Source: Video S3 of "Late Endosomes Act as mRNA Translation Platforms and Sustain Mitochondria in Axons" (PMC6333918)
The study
The authors use live imaging of cultured Xenopus laevis retinal ganglion cell axons to examine how RNAs, RNA-binding proteins and ribosomes relate to endosomes, and whether endosomes have a role in local protein synthesis.

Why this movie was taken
It belongs to a set of two-colour recordings of RNA-related proteins and endosome markers in living axons. Green is GFP-Vg1RBP, an RNA-binding protein (zipcode-binding protein-1) that has β-actin mRNA among its cargo. Red is RFP-Rab5a (early endosomes) or RFP-Rab7a (late endosomes). Embryos were injected with the constructs; eyes were dissected at stage 35/36 and cultured for 24-48 h. Spinning disk imaging; recordings of about 1 min. The opening card names RFP-Rab5a; the video title also lists RFP-Rab7a, so a second clip probably follows, and the last frame is probably from it (not certain). A clock in seconds is printed (last frame 50.89 sec); frame interval not stated. Scale bar 2 µm (last frame). The white arrowhead was added by the authors.

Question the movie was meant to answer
How do the green and red signals in the axon relate to each other in position and movement over time?

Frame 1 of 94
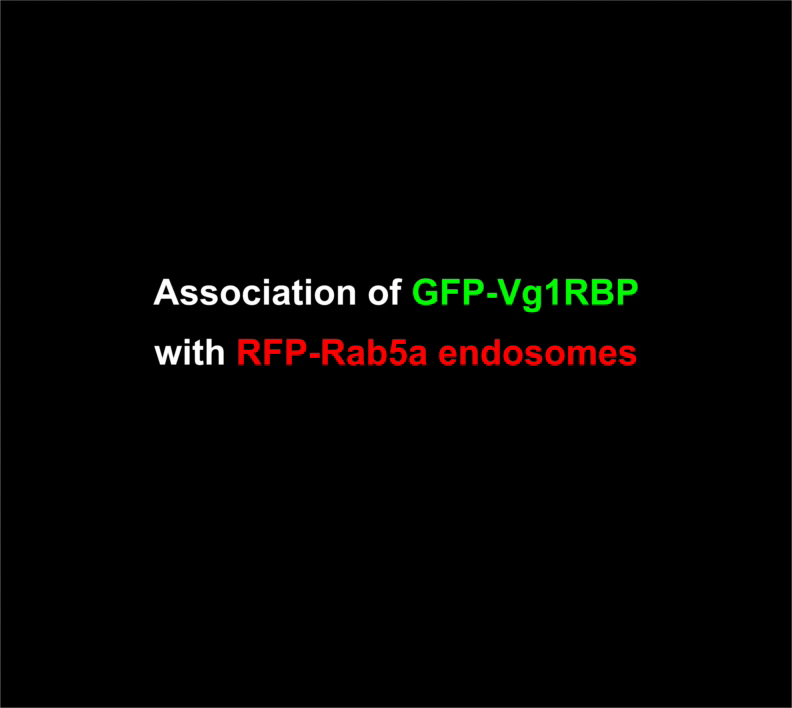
A retinal ganglion cell axon must supply and remodel its growth cone far from its cell body, and it does so partly by translating mRNAs locally. Vg1RBP, the Xenopus zipcode-binding protein, binds target transcripts such as β-actin mRNA and packages them into granules. In other neurons such granules move along microtubules with kinesin and dynein, and their mRNA is held largely silent until a signal releases it. The same thin shaft carries endosomes: Rab5a, in its GTP-bound form, sits on early endosomes that sort freshly internalised membrane and receptors, and these mature into Rab7a-bearing late endosomes, many of which travel back toward the soma.

The experiment asks whether the two systems are physically coupled. If granules ride on or dock at endosomes, GFP-Vg1RBP and RFP-Rab5a should stay together while pausing, moving and reversing. Chance crossings in an axon roughly a micrometre wide should separate quickly, because this is close to the resolution limit, so shared motion is stronger evidence than overlap alone.

No axon is visible yet. The opening card only names the Vg1RBP–Rab5a pair, and its word "association" is the authors' reading, so the state of the granules and endosomes is still unknown.

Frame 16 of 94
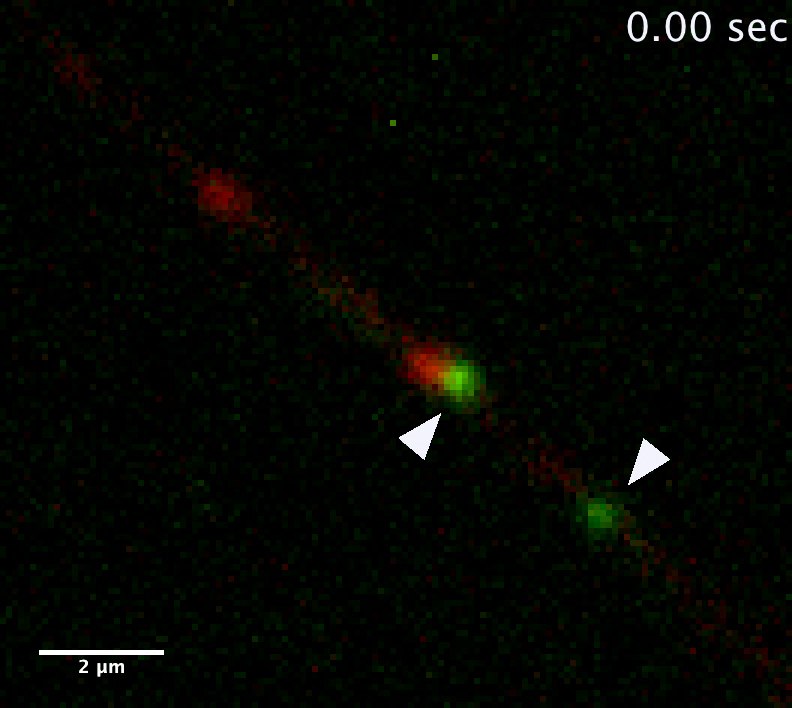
In this stretch of axon, one Vg1RBP granule sits against a Rab5a endosome while a second has no clear partner, so at time zero the two populations are only partly associated. The paired signals lie end to end along the shaft, their centres about half a micrometre apart with a narrow overlap. That fits a granule docked on the endosome's outer face, where an RNA-binding protein in the cytosol would have to attach, rather than one mixed into it. Two neighbours squeezed together in a thin shaft would look the same, and if the channels were taken in turn, movement between exposures could add to the offset.

The second, dimmer granule lies about 3 µm away with only faint Rab5a beside it, and another endosome, about 4 µm to the other side of the pair, carries no obvious Vg1RBP. The weak Rab5a along the shaft is probably cytosolic protein or small vesicles. Neither motion nor the soma's direction can be read yet; the test is whether the pair stays together and whether the lone granule joins it.

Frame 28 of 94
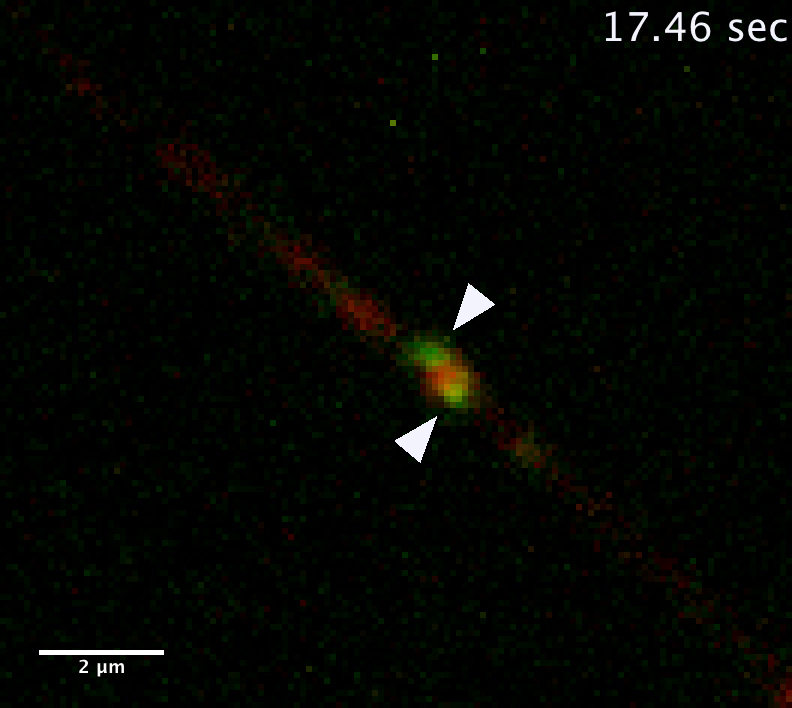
The lone Vg1RBP granule has joined the Rab5a endosome, which now carries or touches two granules. It travelled in bursts: a step of about 1 µm between 1.5 and 4.4 s, a pause, then the last 2 µm or so within a single 1.5 s interval, near 1.5 µm/s. That fits motor-driven transport along microtubules better than diffusion, though no motor is visible. At 10.19 s the Vg1RBP signal on the endosome jumps by about 40%, marking the arrival. A small Rab5a body sweeps in from the same side at about 2 µm/s: it was some 1.5 µm behind the granule before the burst and less than 1 µm from the pair after it. It may have pushed or carried the granule, or merely shared its track.

By 17.46 s Vg1RBP lies at both ends of the Rab5a signal, including the end opposite the newcomer's approach, so the newcomer may already have slid past the endosome. Which granule is which rests on the authors' arrowheads. The original granule and its endosome barely moved and overlap more than at the start, which favours docking over a chance crossing. The newcomer's stop of at least 7 s suggests that it too was captured, but it may be pausing in a crowded shaft.

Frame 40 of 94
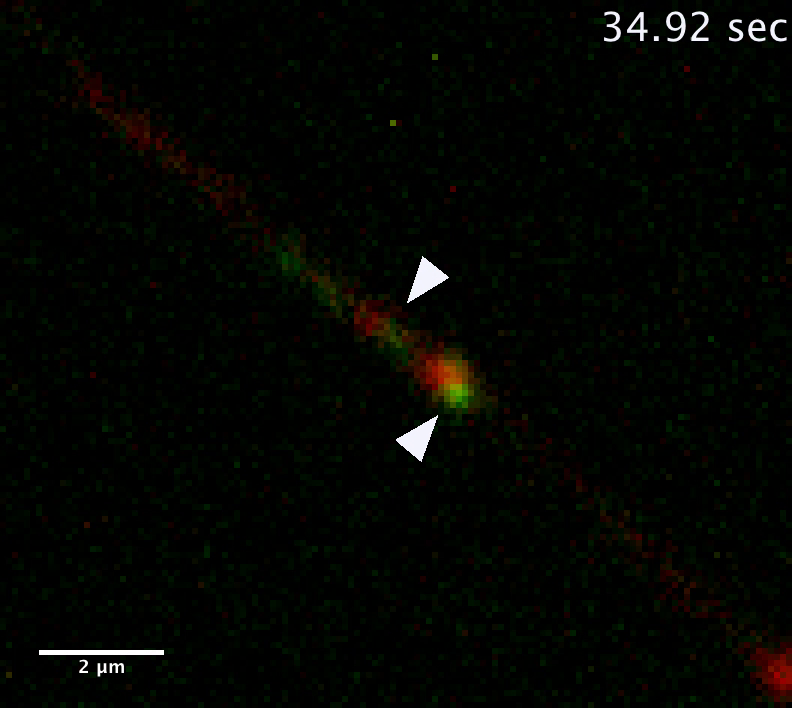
The second Vg1RBP granule seems to dock only temporarily. Vg1RBP attributed to it lies at the end of the Rab5a endosome opposite its approach, edges out by roughly half a micrometre near 20-23 s and returns, then holds until about 33.5 s, some 23 s after arriving. At 34.92 s it lies about 1.1 µm from the endosome's centre on that far side, and the pair loses about a fifth of its Vg1RBP signal in the same step. The dwell is long for a simple crossing, so it suggests a reversible tether, perhaps released when a motor pulled harder, though neither tether nor motor is visible. My earlier idea that it had been captured should be softened to a prolonged stop.

The departing Vg1RBP is faint and lies beside a small Rab5a signal. The granule may be leaving with a piece of endosome, or a separate vesicle may be passing. Other dim Vg1RBP was already on that side at 29-32 s, so its identity is uncertain.

The original granule and endosome remain paired and almost stationary, still slightly offset, which strengthens stable docking on the outer face. The large Rab5a endosome farther along the axon still lacks clear Vg1RBP.

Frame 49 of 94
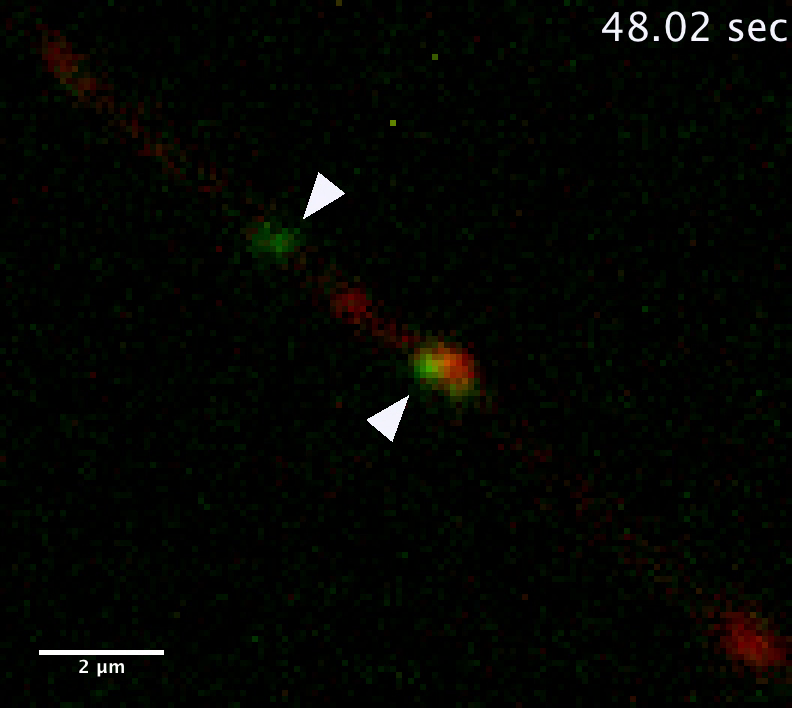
The second Vg1RBP granule leaves the docked pair and carries on in the direction in which it arrived, so its stop at the Rab5a endosome was a long pause in a one-way passage. It travels about 2 µm in 9 s, at roughly 0.2-0.5 µm/s, then slows near 45 s about 3 µm from the pair, where a dimmer Vg1RBP signal already sat; the two may have merged. Sustained travel in one direction, before and after the pause, suggests the same type of motor resuming. A faint Rab5a signal stays with the granule from about 36 to 39 s as it moves some 0.6 µm, and is no longer obvious by 42 s, so my idea that it left carrying a piece of endosome holds for a few seconds at most.

The original pair stays in contact, but its order flips: Vg1RBP leads one end of Rab5a until 43.65 s, has swung to the other by 45.11 s and stays there to 48.02 s, when a weaker Vg1RBP spot is still visible at the old end. The granule may have slid around the endosome, both may have rolled, or a second granule may be slipping past. "Stable docking" should therefore mean persistent contact, not a fixed site. A small Rab5a structure also moves away without Vg1RBP, perhaps a budding tubule or a passing vesicle.

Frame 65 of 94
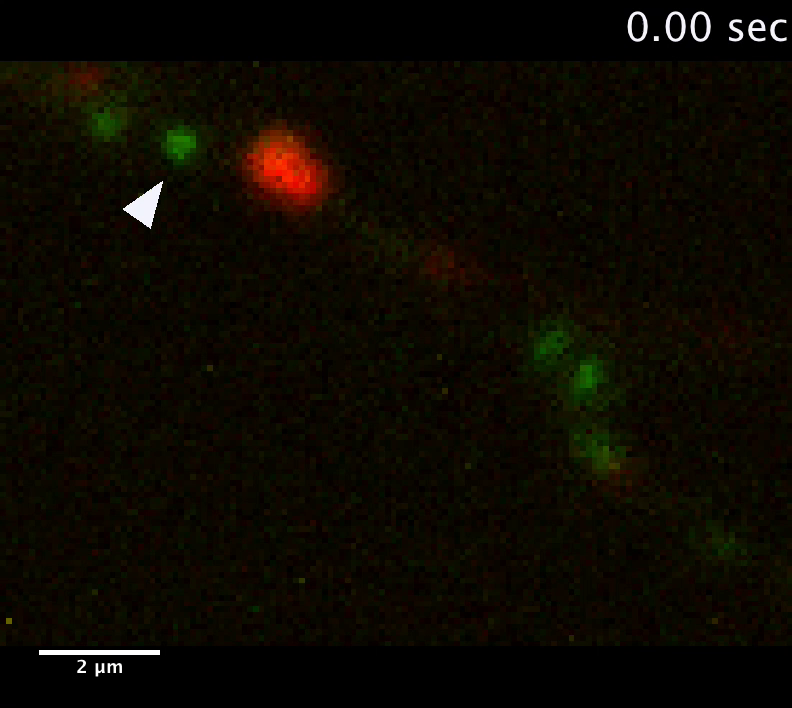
This is a different stretch of axon, with the clock restarted, and the new title card names RFP-Rab7a, so the large, bright body is a late endosome, or a tight cluster of them, about 1.5 µm long including blur. In other cells Rab7 adaptors link to both dynein and kinesin (PMC6331085), and annexin A11 tethers RNA granules to lysosomes (PMC6890474), so a physical link is plausible at this stage too.

At the start, most Vg1RBP granules are not with a bright endosome. The granule the authors mark lies about 1.8 µm from the endosome's centre, with a clear gap between them, and another sits just beyond it. Three more cluster roughly 5-7 µm along the other side, one touching a faint endosomal signal. They sit near a fork, where a second, fainter process leaves the shaft; it may be a branch or a crossing neurite. In Xenopus retinal axons in vivo, RNA granules dock where branches emerge (PMC5563073). A weak Vg1RBP haze over the large endosome may be small granules or signal leaking between channels. The marked granule is therefore a free one, and the test is whether it reaches the endosome and stays.

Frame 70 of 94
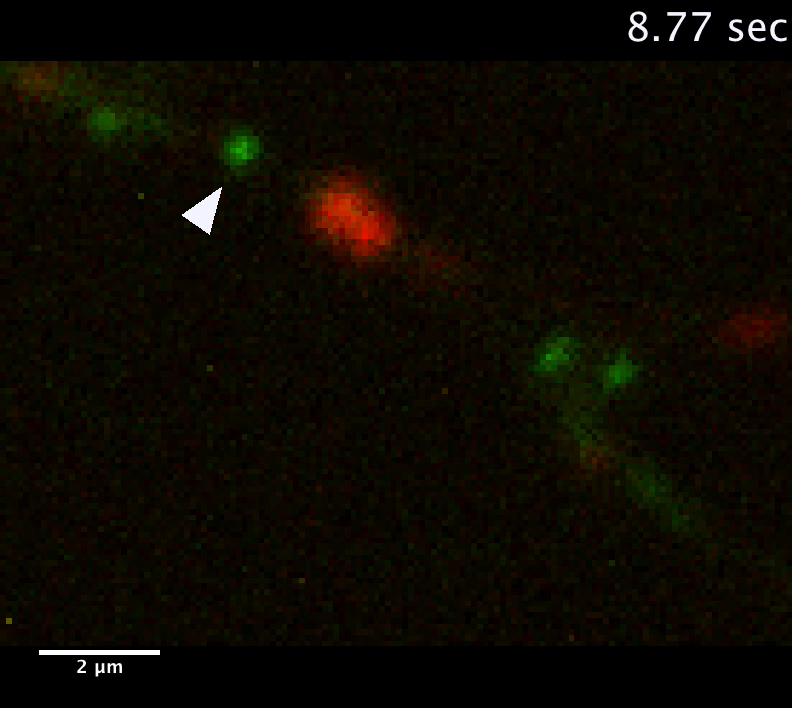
The marked Vg1RBP granule has started to move the same way as the late endosome but has not reached it. Both hold nearly still for the first 3.5 s, apart from the endosome stretching slightly along the axon, as it might under a motor's pull. By 5.26 s the endosome has stepped about 0.7 µm while the granule stayed, widening their spacing from about 1.8 to 2.4 µm. Then, between 7.02 and 8.77 s, both advance roughly 0.9 µm in the same direction, at about 0.5 µm/s.

The granule's neighbour and the faint endosomal signal ahead hardly shift, so the whole axon did not drift. Motor transport on microtubules is likely. The visible gap and the endosome's independent first step argue against rigid coupling; a shared track, or an unseen link, could explain the later joint step.

In the group near the fork, one granule edges away from its neighbour and the third fades into a dim streak, perhaps blurred by motion; none joins the bright endosome.

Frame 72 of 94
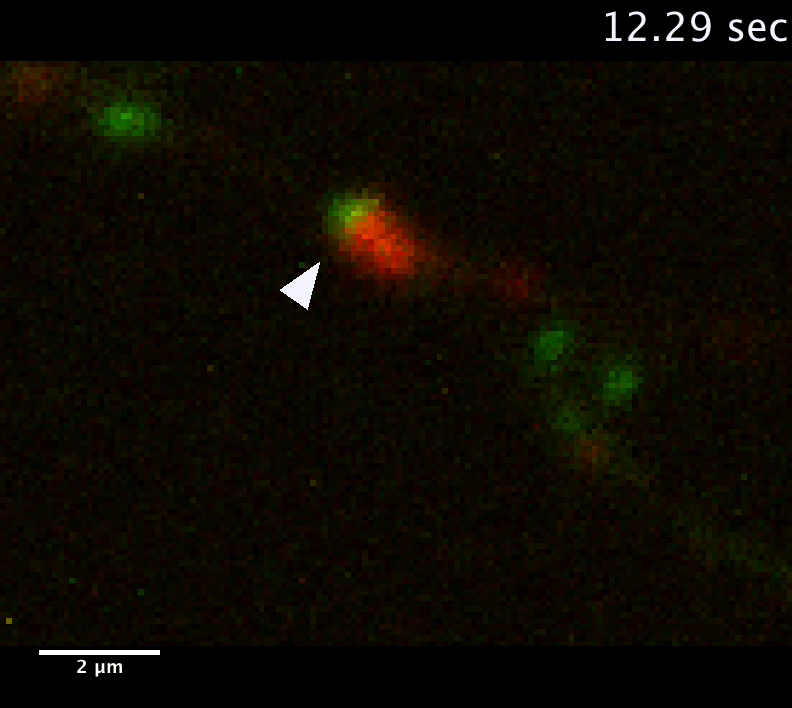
The marked Vg1RBP granule has caught up with the late endosome and made contact with its trailing end. It covered about 1.7 µm in the 1.8 s to 10.53 s, near 1 µm/s, while the endosome crept only about 0.25 µm. That speed fits a motor on microtubules, and because the granule outran the endosome it was probably not being towed, which weakens the unseen link I considered for their earlier joint step.

By 12.29 s both have advanced another 0.3-0.4 µm in the same direction, still overlapping at the edge with centres about 0.6-0.7 µm apart. The fast granule has therefore slowed to the endosome's pace, as a surface-docked granule would, but one blocked behind a bulky organelle would slow too. Two consecutive frames of contact cannot decide between them.

A small Rab7a endosome comes in along the second, fainter process, at about 1.5 µm/s and then 0.8 µm/s, and enters the shaft just ahead of the large endosome. If it is one body, the second process delivers endosomes into this shaft, as a branch would, though two neurites lying together could look the same. It passes about 1 µm from two Vg1RBP granules without taking either along, but they lie to the side of its path, so this is a weak test of selectivity.

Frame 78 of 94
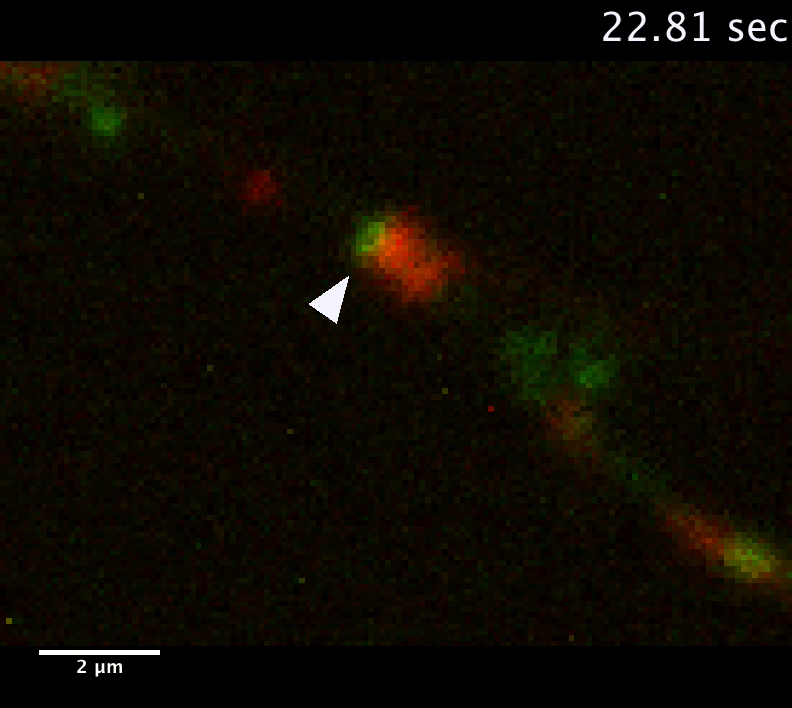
The Vg1RBP granule and the late endosome now behave as a coupled pair, staying in contact for about 12 s since the catch-up. They shuffle rather than travel: both slip back slightly by 17.55 s, then advance about 0.5-0.8 µm together by 22.81 s. Opposing motors could produce this back-and-forth. Following through a reversal supports docking, and the granule keeps to one end of the endosome, with overlap that narrows and widens.

The small endosome that came from the second process tests the blockage idea. It comes up against the large one at about 14-17 s, and a similar body emerges beyond the granule at 21.06 s, moving on at about 0.6 µm/s. If it is the same one, the shaft is passable and the passage did not dislodge the granule; a fragment split from the large endosome is also possible.

Farther along the axon, an elongated endosome arrives travelling the opposite way, with Vg1RBP overlapping its trailing end, possibly a second co-moving pair. Ahead of it, a faint endosomal body that had been stationary near the fork begins to move the same way, by about 0.7 µm. The free granules between merely jostle in place.

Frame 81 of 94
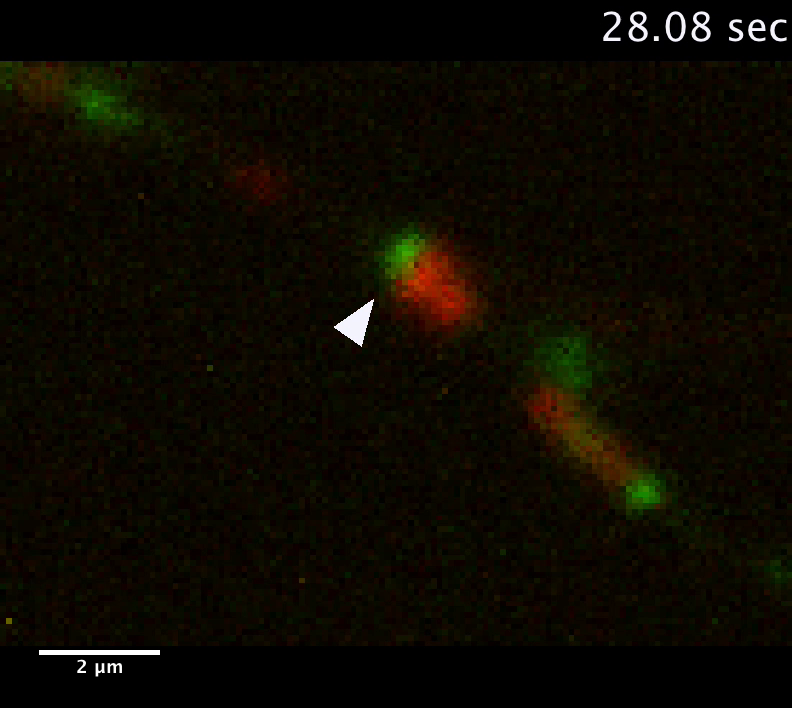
The marked Vg1RBP granule follows its late endosome through another reversal, which strengthens docking. The endosome edges forward, slips back about 0.3 µm by 26.32 s, then advances about 0.6 µm by 28.08 s. The granule lags at the first step, then goes with the next two, always at the same end. Their centres separate from about 0.6 to 0.95 µm and close again to 0.7 µm, as with a flexible tether, while a free granule farther back stays still as the pair slips. Opposing motors could drive the shuffling.

The second pair now looks convincing. The elongated endosome and the Vg1RBP at its trailing tip travel about 2 µm together in 5 s, roughly 0.4 µm/s, toward the first pair. The endosome then meets the smaller endosomal body near the fork, which stopped about 24.6 s after its own short run; their signals join, but contact or fusion cannot be resolved. The two free granules nearby close up beside the junction.

The small endosome beyond the marked granule turns back. At 24.57 s a similar body again touches the granule-bearing end of the large endosome, nearly 2 µm from where it was, and by 28.08 s it is about 2 µm away once more. It appears to shuttle past or against the docked granule without dislodging it, though continuity between frames is not certain.

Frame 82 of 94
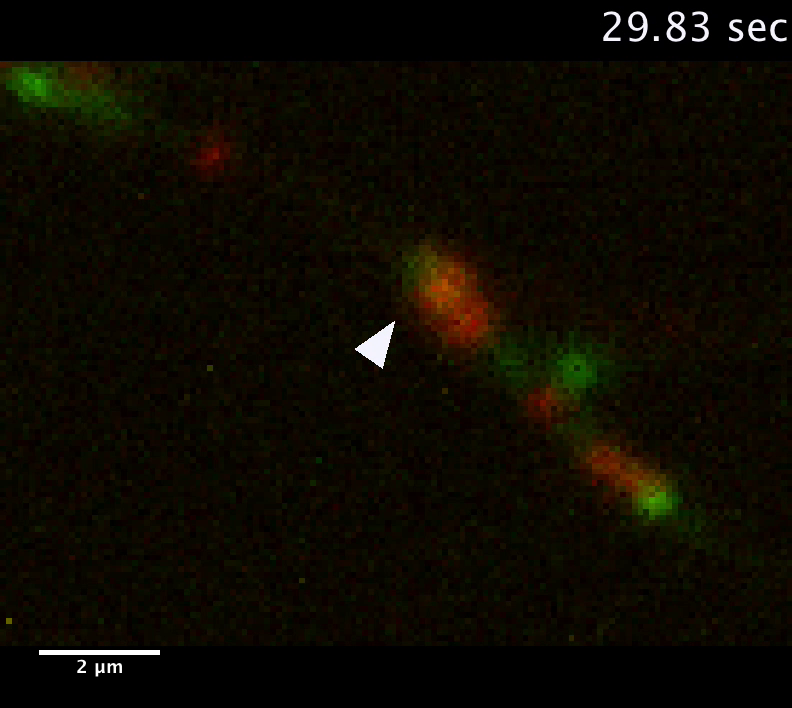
The marked Vg1RBP granule stays with its late endosome as the endosome advances another 0.4 µm or so. Its signal dims and now overlaps the trailing half rather than capping the end, which could mean a granule shifting over the endosome's surface, but the endosome dims in the same frame, so a focus change or motion blur explains it at least as well.

The elongated endosome separates cleanly from the stationary body it had met, which argues against fusion, at least of the whole organelles. Its Vg1RBP tip edges back about 0.2 µm, still at the same end, so this second pair also holds through a small reversal; opposing motors or elastic recoil could explain it. The two free granules part to about 1.1 µm, and the fainter approaches the large endosome's leading end, too briefly to call docking.

Behind the marked pair, the small endosomal signal moves farther away by about 0.9 µm, near 0.5 µm/s, without clear Vg1RBP, continuing its latest outward run. Farther back, Vg1RBP also shifts that way, probably on its own motor.

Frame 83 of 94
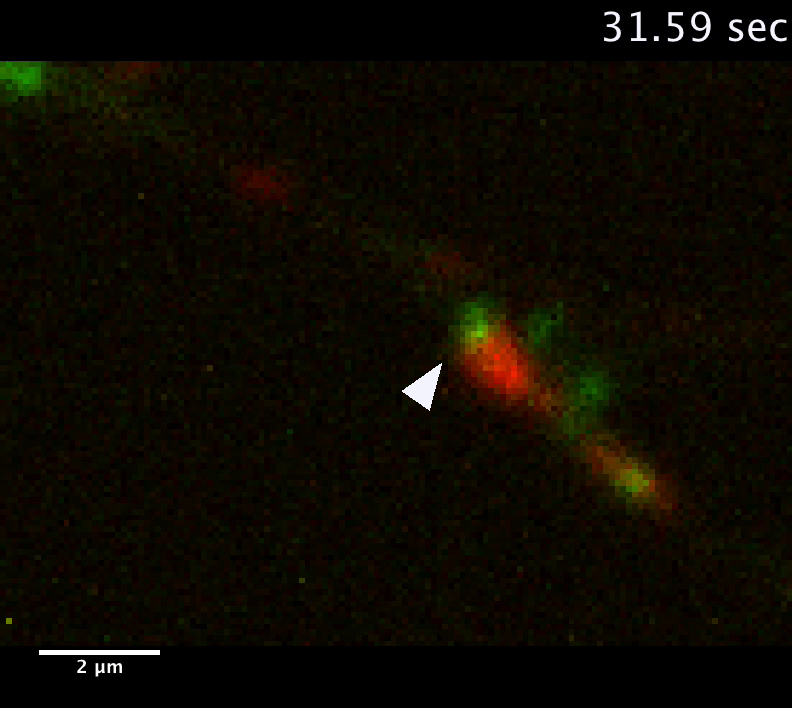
The marked Vg1RBP granule and its late endosome make their longest joint step so far, about 1.3 µm in 1.76 s, or 0.7-0.8 µm/s. Their centres stay roughly 0.7 µm apart with the granule at the trailing end. This fits a motor pulling the endosome with the granule in tow, and since neighbours did not shift alike, the axon did not simply drift. The granule is bright and caps the end again, so its dimming and overlap in the previous frame were probably blur or a focus change.

The endosome now abuts the stationary endosomal body ahead and lies beside the fainter free granule, perhaps squeezing it aside. In the second pair, Vg1RBP shifts about 0.5 µm inward from the endosome's tip while the endosome barely moves, so attachment there looks less fixed.

A faint endosomal signal reappears where the large endosome had been. A similar faint signal sat at that spot when the recording began, before the large endosome covered it, so this is more likely a resident body that was passed than a shed fragment. Like the small endosome's passage, it suggests that organelles can slip by one another here. The small endosome farther back apparently reverses, moving about 1 µm toward the pair.

